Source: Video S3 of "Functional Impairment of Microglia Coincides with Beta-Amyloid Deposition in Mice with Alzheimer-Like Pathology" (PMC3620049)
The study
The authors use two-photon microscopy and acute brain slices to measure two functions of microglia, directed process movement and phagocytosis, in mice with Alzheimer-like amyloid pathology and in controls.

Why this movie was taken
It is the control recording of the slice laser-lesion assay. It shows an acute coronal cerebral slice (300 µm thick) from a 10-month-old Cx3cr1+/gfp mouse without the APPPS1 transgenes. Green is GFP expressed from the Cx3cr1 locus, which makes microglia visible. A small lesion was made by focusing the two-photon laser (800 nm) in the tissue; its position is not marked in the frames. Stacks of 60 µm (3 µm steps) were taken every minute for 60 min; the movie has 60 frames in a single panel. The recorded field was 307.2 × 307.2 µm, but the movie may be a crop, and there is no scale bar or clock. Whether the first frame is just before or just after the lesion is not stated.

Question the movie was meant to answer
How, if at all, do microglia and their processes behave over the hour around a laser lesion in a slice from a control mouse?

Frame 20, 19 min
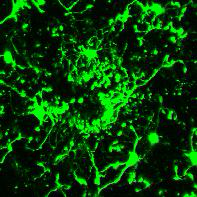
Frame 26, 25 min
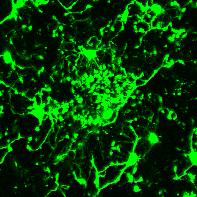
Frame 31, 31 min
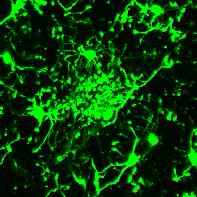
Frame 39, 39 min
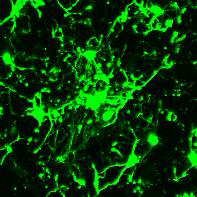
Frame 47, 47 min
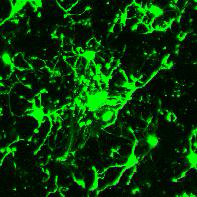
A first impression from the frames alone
Coverage is followed by fast collapse of the mesh into a small plug. Seen: at about 28-31 min process tips cover most of the core. Within about 8 min the mesh vacates the left and lower parts and becomes one saturated mass over or just beside the faint patch, which then holds its place to 60 min. Established: tips converge on laser lesions along purinergic gradients and enclose them. Inference: a separate compaction step that begins only after the fronts meet suggests tip-to-tip adhesion with actomyosin pulling, or abrupt shrinkage of the attractant source. Simple gradient following would more readily give steady infilling. Saturation and z-projection hide individual tips.

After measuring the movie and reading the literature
Microglia mesh collapse continues an earlier inward movement
In one control mouse brain slice, the wide mesh of microglial arm tips over a laser wound shrinks to a small bright clump by about 39 minutes, but this looks like the last stretch of an inward movement already under way, perhaps somewhat faster near the wound, and not a separate step that starts after the tips meet.

When brain tissue is injured, microglia send processes to the wound. In this control slice the first reader saw tips spread over the lesion by about 30 min, then collapse into a small plug, and suggested a separate compaction step with adhesion and pulling.

What cannot be tested comes first: there are no raw stacks, inhibitors or ATP sensor, so depth and cause stay open, and this is one event in one movie.

The picture is real. Within 30 px of the plug, bright coverage climbs from 0.195 to 0.707 at frame 31, drops to 0.565 at frame 39, and partly recovers; the central disc nears saturation by frame 39 and stays so. The plug sits on the faint frame 1 patch and the authors' lesion circle. Drift is smooth.

The separate step is not supported. Inward tracks start early and reach the centre at about frames 36-38. Shells at 44 to 26 px half-clear at frames 19-28, before coverage peaks. Outer radii peak before inner ones in 11 of 12 sectors; of 10 moving structures tracked across frame 28, 6 were already inward and 2 started only afterwards. With an apparently missing minute restored, the pooled peak moves at 1.15 px/min outside and 1.43 inside 24 px; synthetic rings gave 1.19/1.32 for constant speed and 0.93/2.00 for two phases.

Some measurements go the other way. Inner speed exceeds outer in 7 of 8 usable sectors, and innermost patch speed rises from 0.22 to about 0.6 px/min after frame 28 while the middle ring does not. So I claim continuing convergence, not constant speed. Late acceleration is possible; a steeper gradient near the wound would suffice, and pulling is not excluded.

Convergence to an aggregate appears in 2 of 3 other movies, but a clear mesh-to-plug contraction in none: weak in the amyloid slice, a broad disc in the in vivo control, nothing in the in vivo amyloid movie.

The paper reports accumulation, not this sequence. Its mean control slice curve levels off near 33-42 min before rising, resembling this movie's curve, but the dip is within error. Fig. S1 shows only plaques. In PMC7769883 a ring of processes moves onto a laser injury and has converged by 30 min, needing P2Y12 in slices; PMC6916289 follows the front to convergence. I judge this a case of known convergence. Testing pulling needs the stacks and myosin inhibition after contact.

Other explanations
1) Tip-to-tip adhesion with actomyosin pulling after the fronts meet (first reader). For: coverage falls after frame 31; inner speed exceeds outer in 7 of 8 usable sectors; inner patch speed rises; 2 of 10 tracks start only after frame 28. Against: clearing starts before full coverage; 6 of 10 tracks already inward; pooled speed has no clear break. Faster approach near a source could also come from a steeper gradient (inference). 9%. 
2) Abrupt shrinkage of the attractant source. For: small end point on the lesion. Against: tips head to the same centre from early on; no ATP sensor. 5%. 
3) Focus or projection change. For: only a flattened 60 um stack, slow drift. Against: neighbouring somata persist, drift smooth, tracks continuous. 3%, depth untested. 
4) Display artefact alone: clipping and the missing frame exaggerate solidity and abruptness but do not create 32 px of inward travel. 3%.

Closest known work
Nearest: PMC7769883 (opened, passages): two-photon laser injury in cortical slices and in vivo. A ring of processes moves in coordination onto the injury at 14 min and has converged by 30 min, directed movement then less pronounced; in vivo an initial wave from within about 45 um converges in about 20-30 min; P2Y12 block or knockout abolishes the slice response. Same: inward ring, time scale, plateau. Left as new: only the dip in coverage as the mesh tightens to a plug, in one movie. 
PMC6916289 (opened, passages): laser ablation or ADP pipette in hippocampal slices, front followed in 32 sectors to complete convergence (about 8 and 15 min); no later compaction seen in the passages. 
PMC10929239 (opened, passages): convergence on an ATP pipette by 30 min in slices, about 1-1.5 um/min. 
PMC4424843 (opened, passages): microglial calcium after laser injury; not this step. 
PMC11487088 (abstract opening only): microglial traction proposed for zebrafish brain wound closure over 24 h. 
PMC9503817 (abstract opening only): macrophages seal zebrafish brain wounds.

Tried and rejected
Ridge tracing in 12 sectors: median 0.73 px/min in frames 18-27 versus 0.84 after 28, but several paths locked on static processes; the first attempt crashed. Strictly constant speed was dropped after the sector fits. Four sectors gave unphysical fits (0, 30, 210, 300 degrees) and were left out of the speed count. Tip tracking: 39 seeds, 30 tracked both ways, only 10 moving; some later near-zero speeds may be lock-on to static processes. Total GFP rejected because the centre is clipped. Searches on myosin, adhesion and cloaking found nothing closer.

